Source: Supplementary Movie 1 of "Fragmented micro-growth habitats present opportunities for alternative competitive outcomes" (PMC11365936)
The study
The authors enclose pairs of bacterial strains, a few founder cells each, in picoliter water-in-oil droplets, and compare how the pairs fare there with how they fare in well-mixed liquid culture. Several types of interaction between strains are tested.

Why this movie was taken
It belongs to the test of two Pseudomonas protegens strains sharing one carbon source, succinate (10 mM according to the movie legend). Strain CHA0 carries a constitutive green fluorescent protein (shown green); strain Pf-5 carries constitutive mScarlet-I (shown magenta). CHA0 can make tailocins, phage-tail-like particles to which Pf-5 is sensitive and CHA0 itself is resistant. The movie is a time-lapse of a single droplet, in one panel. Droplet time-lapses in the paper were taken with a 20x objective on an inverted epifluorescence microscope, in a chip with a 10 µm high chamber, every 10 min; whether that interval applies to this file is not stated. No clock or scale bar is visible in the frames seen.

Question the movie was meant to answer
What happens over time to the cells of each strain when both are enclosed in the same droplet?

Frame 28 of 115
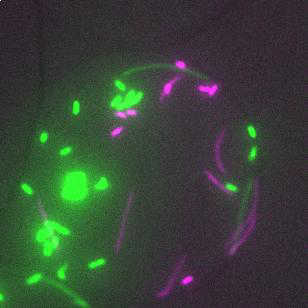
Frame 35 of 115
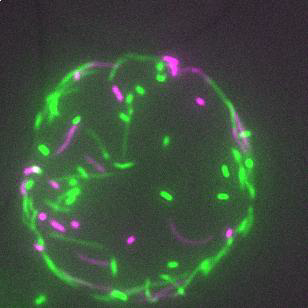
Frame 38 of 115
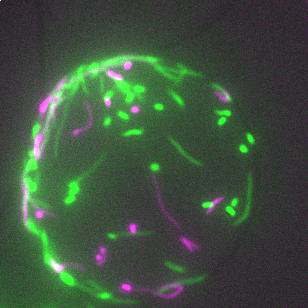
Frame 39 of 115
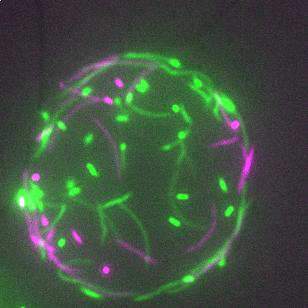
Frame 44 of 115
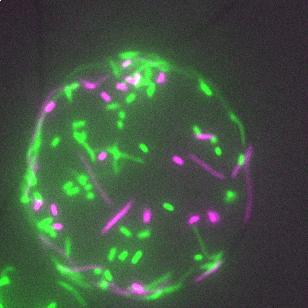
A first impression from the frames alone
CHA0 clusters of very different size and density come apart together, which suggests a droplet-wide cue rather than starvation inside one dense clump. Seen: at frame 30 CHA0 holds a dense interior clump, a smaller cluster near the edge and a loose upper cluster. The upper one is already opened out by frame 33. The dense masses are reduced to small remnants by frames 35-36. Inference: if local depletion inside dense clumps were the trigger, the densest clump should go first and the loose one last, so this order weakens the explanation in my notes. A shared cue such as falling oxygen, a secreted signal or a motility switch fits better. Both populations keep growing afterwards, so dispersal comes before general exhaustion. Established: in other pseudomonads, lower cyclic-di-GMP releases surface adhesins.

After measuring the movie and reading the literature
Bacterial clumps in one droplet dissolve nearly together
In one tiny droplet, three of three clumps of a soil bacterium, different in size and density, broke up within a few movie frames of each other as the bacterium's growth in light output slowed; the cause was not tested, but related bacteria do this when food or oxygen runs short.

Three clusters of Pseudomonas protegens CHA0 share this droplet: a dense interior clump fixed from frame 9, a cluster near the rim and a loose upper one. Three of three break up within frames 30-36. Packed area falls to half at frame 32 (edge), 33 (upper) and 35 (interior), medians over 12 settings, and the spread is 2-3 frames in 10 of them. Clump-free areas give 0-9 px by the same measure. Drift, focus and saturation do not explain it.

The event is less clean than first described. The edge cluster had lost 52-58% in single frames before and regrown. The upper site's timing slides to frame 27 at the strictest threshold, and the site is crowded again from frame 45. Only the interior clump goes for good, through frame 70. Three sites in one droplet also leave room for chance: 0.02-0.06 under a simple null whose window was chosen afterwards.

The tests that would settle the cause could not be run: many droplets, and readouts of oxygen, succinate or cyclic-di-GMP. What is seen is timing. CHA0 signal growth slows about four-fold at frames 29.5-30.5, shortly before break-up, and correcting for clipped pixels does not remove this. The first reader's contrast between a shared cue and starvation is therefore too sharp. The order, densest last, weakens starvation inside a dense core; it does not weaken a shortage across the droplet. Against a simple shortage, Pf-5 signal keeps rising, and GFP per cell changes with growth phase.

Movie 2 cannot test simultaneity, because CHA0 forms no lasting clump. One Pf-5 clump dissolves there at frames 38-39. In two of two droplets break-up falls near 0.55 of later fluorescence, a coarse match. CHA0 swims from the start of that movie, so no population-wide motility switch is required.

Fig 5d, top row, holds a CHA0 clump at 6.5 and 8 h that is gone at 16 h, without comment. No supplementary figure title names these strains. The nearest known result is dispersal of P. aeruginosa aggregates when carbon, nitrogen or oxygen runs short; P. putida gives starvation-driven and signal-driven counterparts. What remains new is the species and the timing of single clumps in a sealed droplet.

I favour droplet-wide depletion (about 0.55), over an accumulating signal (0.2) and coincidence (0.17). Break-up times from many droplets, set against biomass and clump size, would decide.

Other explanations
1. Secreted signal or biosurfactant reaching a level in the sealed droplet (about 0.2). For: shared timing; P. putida microcolonies collapse after AHL and putisolvin induction. Against: no readout; both this and depletion scale with biomass, so these movies cannot part them.
2. Independent break-up that happens to coincide (about 0.17). For: only three sites in one droplet; null chance up to 0.06 (0.10 for 4 frames) in a narrow window; earlier 52-58% drops of the edge cluster; upper timing ranges 27-34 with threshold; loosest first and densest last is what structural weakness would give. Against: the interior clump is oldest (fixed by f9) yet goes in the same few frames and does not re-form.
3. Disturbance by swimmers or droplet flow (about 0.06). For: rim signal rises at f34. Against: small background shifts; streaking swimmers seen from f5 without loss of the clump.
4. Focus, saturation or display (about 0.02). Against: sharp separate cells at the sites; clipping test leaves the slowdown in place.
Core-only starvation: disfavoured, since the densest clump goes last in this droplet. A population-wide motility switch is not needed: CHA0 streaks are present from early frames in both movies.

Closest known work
Nearest, opened: PMC2677461. P. aeruginosa grows as aggregates in batch culture and disperses to single free-swimming cells on carbon, nitrogen or oxygen limitation. Same: whole-culture aggregate break-up when a shared resource runs short. Differs: species, well-mixed flasks, particle sizing and not single clumps. 
Opened: PMC5741744, P. putida biofilm dispersal at onset of stationary phase through the stringent response, BifA and LapG; bulk assay. 
Opened: PMC4309448, P. putida IsoF microcolonies collapse suddenly after AHL and putisolvin induction; flow chamber, signal-driven. 
Abstract only: PMC3032545, PMC4811653. 
Left as new: P. protegens, and the timing of three individual clumps within one sealed picolitre droplet. Searches 20, 21, 28, 29, 33 returned no report of it; they cover titles and abstracts of open papers only.

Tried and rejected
Streak versus compact area as a motility measure: classes most area as streak at all times. Clump-to-rim mass balance: spoiled by saturation and large frame-to-frame swings. Magenta growth bend: depends on window. Registration at f38: failed. Earlier half-times 33/34/35 were total area; packed area at several settings replaces them. Clumps in neighbouring droplets: only slivers in view, not measured.

